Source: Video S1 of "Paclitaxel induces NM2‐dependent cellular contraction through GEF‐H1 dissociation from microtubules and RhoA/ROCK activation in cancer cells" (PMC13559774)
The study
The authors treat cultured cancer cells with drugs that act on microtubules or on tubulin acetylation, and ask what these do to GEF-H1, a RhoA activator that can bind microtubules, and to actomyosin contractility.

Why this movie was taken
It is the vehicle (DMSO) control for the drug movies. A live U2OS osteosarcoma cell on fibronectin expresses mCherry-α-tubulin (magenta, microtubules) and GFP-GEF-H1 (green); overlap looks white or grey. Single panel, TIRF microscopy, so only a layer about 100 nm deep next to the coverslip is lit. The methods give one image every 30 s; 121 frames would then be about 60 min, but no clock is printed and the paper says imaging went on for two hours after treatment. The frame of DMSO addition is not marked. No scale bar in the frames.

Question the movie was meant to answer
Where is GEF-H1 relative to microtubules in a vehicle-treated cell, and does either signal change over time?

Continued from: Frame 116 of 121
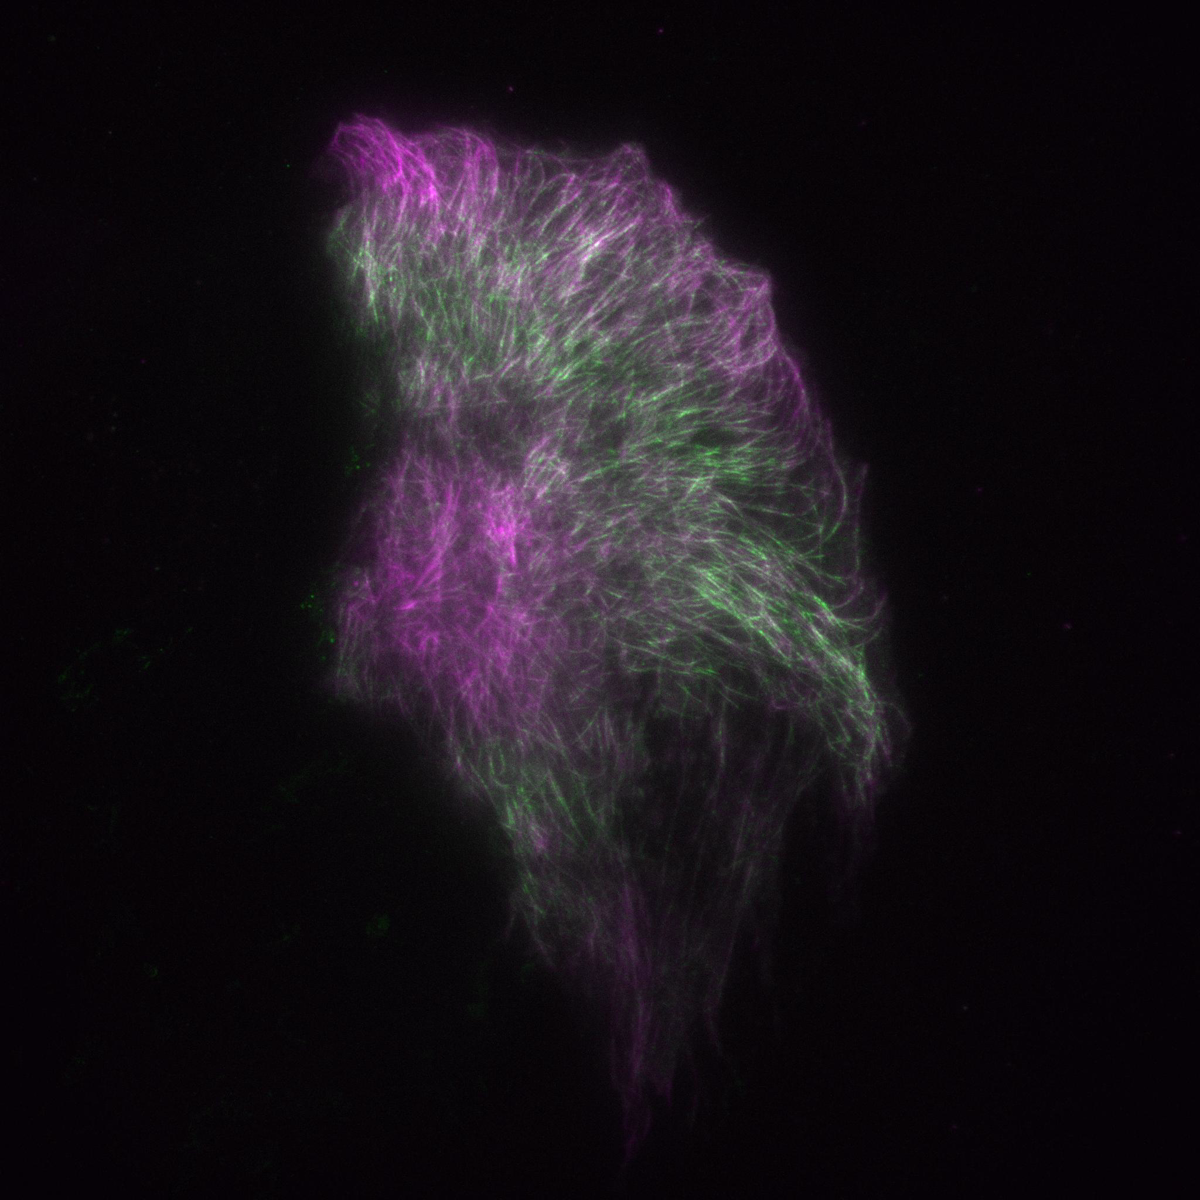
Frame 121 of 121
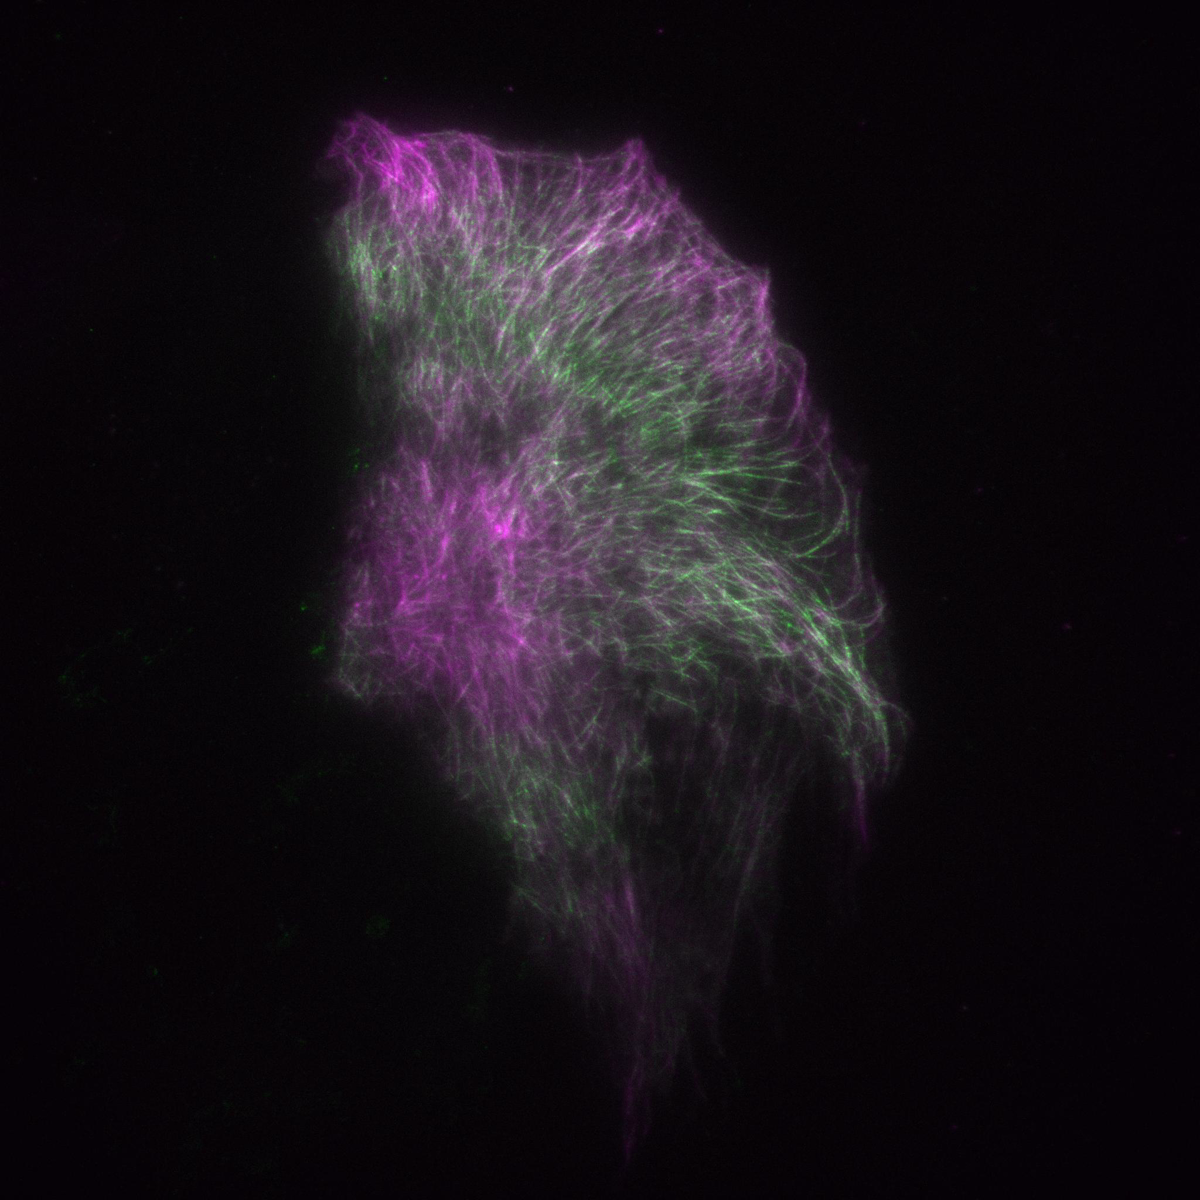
The vehicle-treated cell ends the movie with GEF-H1 still on a dense microtubule network, though that network keeps reshaping over these last 2.5 min or so, if the stated interval holds. Below the outer corner, the smooth tubulin-rich line breaks into outward-bowed loops and hooks, probably as microtubules buckle against the margin or are carried inward by actin flow. They remain GEF-H1-poor.

Just inside, long filaments sweep into the margin and turn along it with GEF-H1 visible around the bend. This weakens my suggestion that distal segments are generally sparsely coated; the coat probably differs between microtubules as well as along them.

Tubulin-rich microtubules re-enter the small point below, so their withdrawal was again reversible. Both convergence points in the hub persist, while the streaks around them fade. The tail and lower margin stay sparse: since early in the movie each has lost about half of both its tubulin and its GEF-H1 signal.

The main corners hold to the end. Vehicle therefore brings no visible mass release of GEF-H1, general loss of microtubules or whole-cell contraction here, although the tail thins locally and RhoA activity and force were not measured.

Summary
GEF-H1 activates RhoA. From other work, microtubules hold it in an inactive form, and its release activates RhoA [PMC13751295]; the resulting contraction needs ROCK [PMC7399486]. This U2OS cell keeps a visible GEF-H1 store on microtubules throughout, about 60 min if frames are 30 s apart. GEF-H1 coats filaments between hub and convex edge most strongly, while tubulin dominates the hub and outer corner bundles.

This pattern exists before the DMSO label appears at frame 15 (about 7 min) and persists at frame 24 (about 11.5 min). Along the outer convex margin the GEF-H1:tubulin ratio rises by about half, starting before the label and highest around frames 33 to 71, then falls partly back by frame 121. GEF-H1-rich microtubules curve along the lower margin by frame 58 (28.5 min), rearrange, and converge again by frame 86 (42.5 min). The network thus turns over, probably through growth, shrinkage, bending and sliding. The tail and lower margin lose about half of both signals, but the main corners hold and the cell's footprint shrinks by only 4 to 5%, with no sign of whole-cell contraction.

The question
Largely answered for this cell. GEF-H1 lies along microtubules, clearest between hub and convex edge, in every frame examined; frames 1, 24, 58, 86 and 121 show it well. Vehicle causes no visible mass release: the fine-scale match between the two signals (correlation) is about 0.7 throughout, whereas in the study's vinblastine movie it falls from 0.60 to 0.40 and in its paclitaxel movie from 0.64 to 0.52. Both signals do change over time. After the jump between frames 1 and 2, probably focus, tubulin in most of the cell falls by about 10% and GEF-H1 by about 6% by frame 121, which may include bleaching; the larger changes are regional. TIRF misses deeper microtubules and much of the cytosol, and display scaling is unknown, so ratios are relative. This is one cell, and neither RhoA activity nor force is reported, so contractility is judged only from shape.

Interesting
1. GEF-H1 stays sparse on hub and corner-bundle microtubules; a cell in the vinblastine movie shows the same tubulin-dominated hub before drug. Lattice conformation is a candidate cause, since expanded lattices bind GEF-H1 poorly in other work, while changing tubulin modifications did little [PMC13751295]; competing MAPs or lattice age remain possible. The pattern is fairly sure; the cause is a guess. Test with tubulin-normalised line scans and a second microtubule-binding protein as control.

2. Microtubules thin between the tail and the GEF-H1-rich lower margin from about frame 48 onward, and GEF-H1 falls in step with tubulin. The cell may be dismantling its tail, or membrane may be lifting out of the TIRF layer. The loss of signal is sure; whether GEF-H1 is freed there to act on RhoA is speculative. Test with confocal or alternating widefield imaging and a RhoA biosensor.

3. The margin's GEF-H1:tubulin ratio rises and falls without a drug, at first mainly because tubulin thins while GEF-H1 stays. Poorly coated microtubules may turn over faster than coated ones. Moderately sure of the change, unsure of the cause; it sets how large a drug effect must be to count. Some coated microtubules also keep GEF-H1 around bends (frames 58 and 121), so curvature alone may not strip it. Test with an actin marker, an end-binding protein, faster imaging and FRAP.

